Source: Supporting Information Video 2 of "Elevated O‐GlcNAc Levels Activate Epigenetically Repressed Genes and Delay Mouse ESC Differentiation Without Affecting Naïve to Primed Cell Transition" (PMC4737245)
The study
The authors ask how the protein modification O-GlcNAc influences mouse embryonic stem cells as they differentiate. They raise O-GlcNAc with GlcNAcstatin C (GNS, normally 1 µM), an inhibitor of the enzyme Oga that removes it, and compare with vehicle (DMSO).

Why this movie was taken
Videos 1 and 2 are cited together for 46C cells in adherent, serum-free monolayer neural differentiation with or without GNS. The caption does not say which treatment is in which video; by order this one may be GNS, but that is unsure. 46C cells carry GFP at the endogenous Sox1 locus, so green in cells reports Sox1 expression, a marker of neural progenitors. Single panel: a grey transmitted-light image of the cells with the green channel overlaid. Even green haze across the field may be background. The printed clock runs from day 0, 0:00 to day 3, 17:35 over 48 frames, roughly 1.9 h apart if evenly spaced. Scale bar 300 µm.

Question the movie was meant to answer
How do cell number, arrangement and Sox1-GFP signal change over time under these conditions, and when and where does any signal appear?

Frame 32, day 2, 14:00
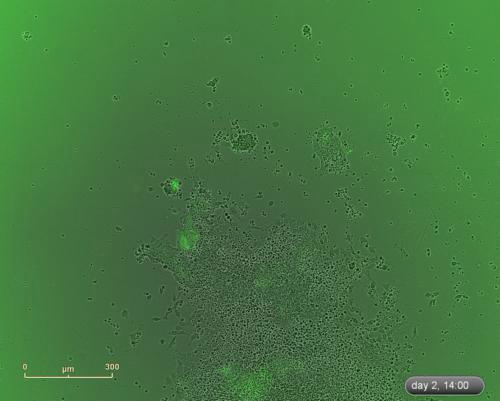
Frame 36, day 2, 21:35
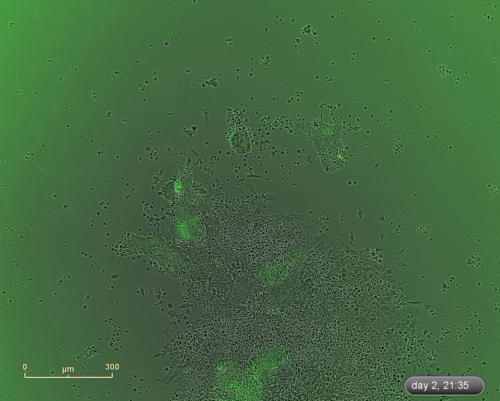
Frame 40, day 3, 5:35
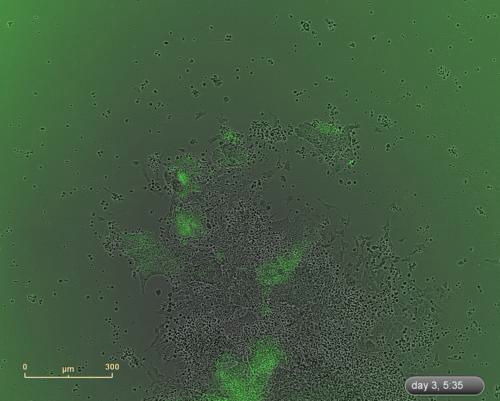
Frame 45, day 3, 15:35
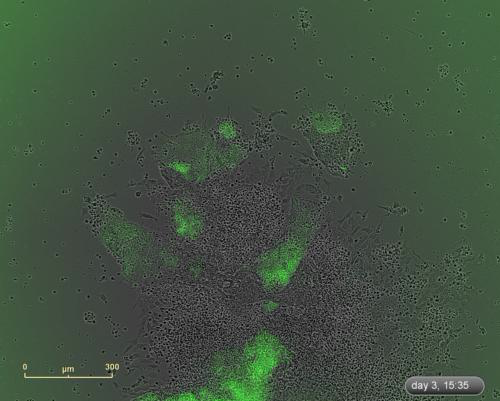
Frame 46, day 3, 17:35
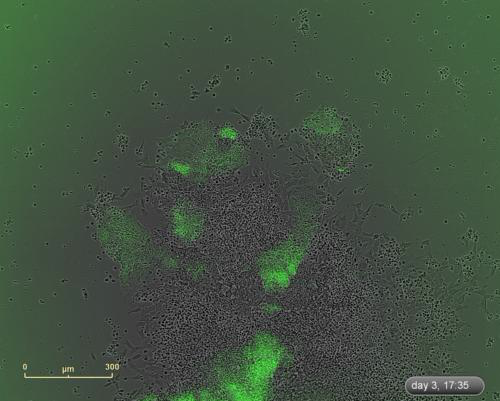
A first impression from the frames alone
Sox1-GFP domains lie around and between dense GFP-negative mounds rather than at random. Seen: late in the movie a rounded, tightly packed, GFP-negative dome is bordered by positive domains on most sides: the tip sheet in front, the wedge focus on one flank and the mid-sheet band on the other. The faint patches between lobe and band lie roughly along the seam between this dome and the next dense mass, and the small focus behind the band sits between two larger domains. The notes describe sharp borders but not this shared layout. Inference: seam cells may have more spreading or tension, less crowding, or less exposure to self-secreted anti-neural factors. Alternatively, growing negative clones may simply push positive cells aside. Established: self-secreted BMP and LIF-type signals can oppose neural commitment. With one field and few domains, chance remains possible.

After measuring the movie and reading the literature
No seam preference shown for neural-reporter patches
Patches of stem cells that switch on a neural gene do flank a dense mass of cells without the signal, but across about a dozen patches in one field they are no closer to the edges of crowded areas than random placement would give, and at least two of eight tracked patches were on before that mass filled in.

What came out against the finding comes first. Mounds were outlined by transmitted-light texture and each GFP domain was compared with random placements of the same shape in the sheet. In 9 of 9 frames tested between 36 and 46, domains were no closer to mound boundaries than chance, whether weighted by area or equally. Eight tracked foci were also not nearer to boundaries when they switched on (mean 60th percentile, P 0.83). The test has limits: it always detects a preference shared by all domains, detects one shared by three quarters in 73-81% of runs, but one shared by half in only 40-53%. A strong rule is therefore unlikely; a partial one is not excluded.

What is seen stands in part. The negative dome is real: at frames 36-42 it has no excess green and no pixels at the display floor, though by frame 46 the floor hides 89% of it. Positive patches flank it in 7 of 12 sectors at frame 42, with the upper right open. A tendency to lie in less textured sheet appears in 6 of 9 frames but fails at the stricter GFP threshold in 5 of 5.

Order is mixed. Attached cells covered about 15% of the dome box at frames 20-24 and 91% by frame 34. Two of eight foci, the wedge and an isolated tip colony, were clearly on before; the bottom focus was also visible by eye at frame 19, on an unstable track. The band came on while the dome filled, and lasting signal in the other five dates to frames 32-36. So early foci explain part of the flanking, not all. The wedge moved about 220 um while the isolated colony stayed put; pushing by negative cells is possible but untested.

Video 1, with twice the positive fraction, shows no preference apart from one uncorrected three-domain test at P 0.004.

The best reading, at about 0.6, is scattered Sox1 onset followed by patch growth, with negative cells filling in between. Clonality, mechanism and the identity of the negative cells are inference. The paper uses the videos for a fall in Sox1-GFP cells, and Fig 2B pictures adjoining Oct4 and Sox1 blocks without analysing them; supplementary Figs 1-3 add no layout. Which treatment Video 2 shows is not stated; its smaller GFP area fits GNS by inference. Kin-restricted SOX1 onset (PMC11385471) and persistent Sox1-negative cells (PMC3865744) are published. One field and about a dozen domains leave nothing new established.

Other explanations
1. Seams promote Sox1 (tension, less crowding, less self-secreted inhibitor): about 0.15. For: dome flanked in 7 of 12 sectors; 5-6 of 8 foci come on as the dome fills; weak low-texture trend; one Video 1 test at P 0.004. Against: boundary distance at chance in 9 of 9 frames and at onset (n=8), a strong preference would have been detected; 2 of 8 foci precede the dome. A preference limited to half the domains or fewer is not excluded.
2. Growing negative cells displace positive patches: about 0.35 as a contributor, not exclusive of the best explanation. For: 1 focus (wedge) moves about 220 um as the dome fills beside it. Against: it also moves with the advancing sheet; no cell tracking, so untested.
3. GFP avoids the most crowded cells: about 0.2. For: 6 of 9 frames in Video 2. Against: lost at the stricter threshold, absent in Video 1, driven by faint patches at thin margins.
4. Display floor or thickness hides GFP in the dome: about 0.1. Clipping is 89% at frame 46 but 0% at frames 36-42, when it is already negative. Thickness untestable in widefield.
5. Chance layout of 10-14 domains in one field: compatible with the best explanation.

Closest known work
Nearest: PMC11385471 (opened): tracked mouse ES cells; usually only some related cells in colony sub-branches become SOX1+, most likely from a decision in a common ancestor. Same: patchy onset. Differs: retinoic-acid medium, real single-cell tracking, no mound geometry, no GNS.
PMC3865744 (opened): Sox1-GFP ES cells in monolayer neural differentiation; 20-40% fail to become Sox1-GFP+ by day 4 and stay Cdh1+ (Oct4+ or Krt8+). Same: persistent negative cells in this type of culture; a candidate identity for the dome. Differs: fixed staining, no seam test.
PMC4171571 (opened): Brachyury at edges of disorganising colonies, pluripotent tight balls. Differs: mesendoderm under Activin/Chiron.
PMC4737245 (source, opened): segregated blocks in Fig 2B.
PMC5783419 (opened): nothing spatial in the passage returned. PMC3578729 (abstract only): ES cells secrete and respond to BMPs.
Left as new: nothing established; only a negative seam test in one field and a fragile low-crowding trend.

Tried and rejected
Whole-mask rotation null: clock region leaked into the sheet mask and the bottom domain restricted moves; replaced by per-domain placement. First per-domain run returned no output. Distance to sheet edge: not different from null in either movie. Overlay lowering texture: unlikely, since Video 1 GFP areas, more extensive, show no texture drop. Stage drift: rejected, outlier colony nearly static. Lobe backtracking failed. My own first claim that the main foci precede the dome was too wide: only 2 of 8 clearly do. My first wording that the planted control makes the test decisive was also too strong: power is 40-53% if half the domains prefer seams.

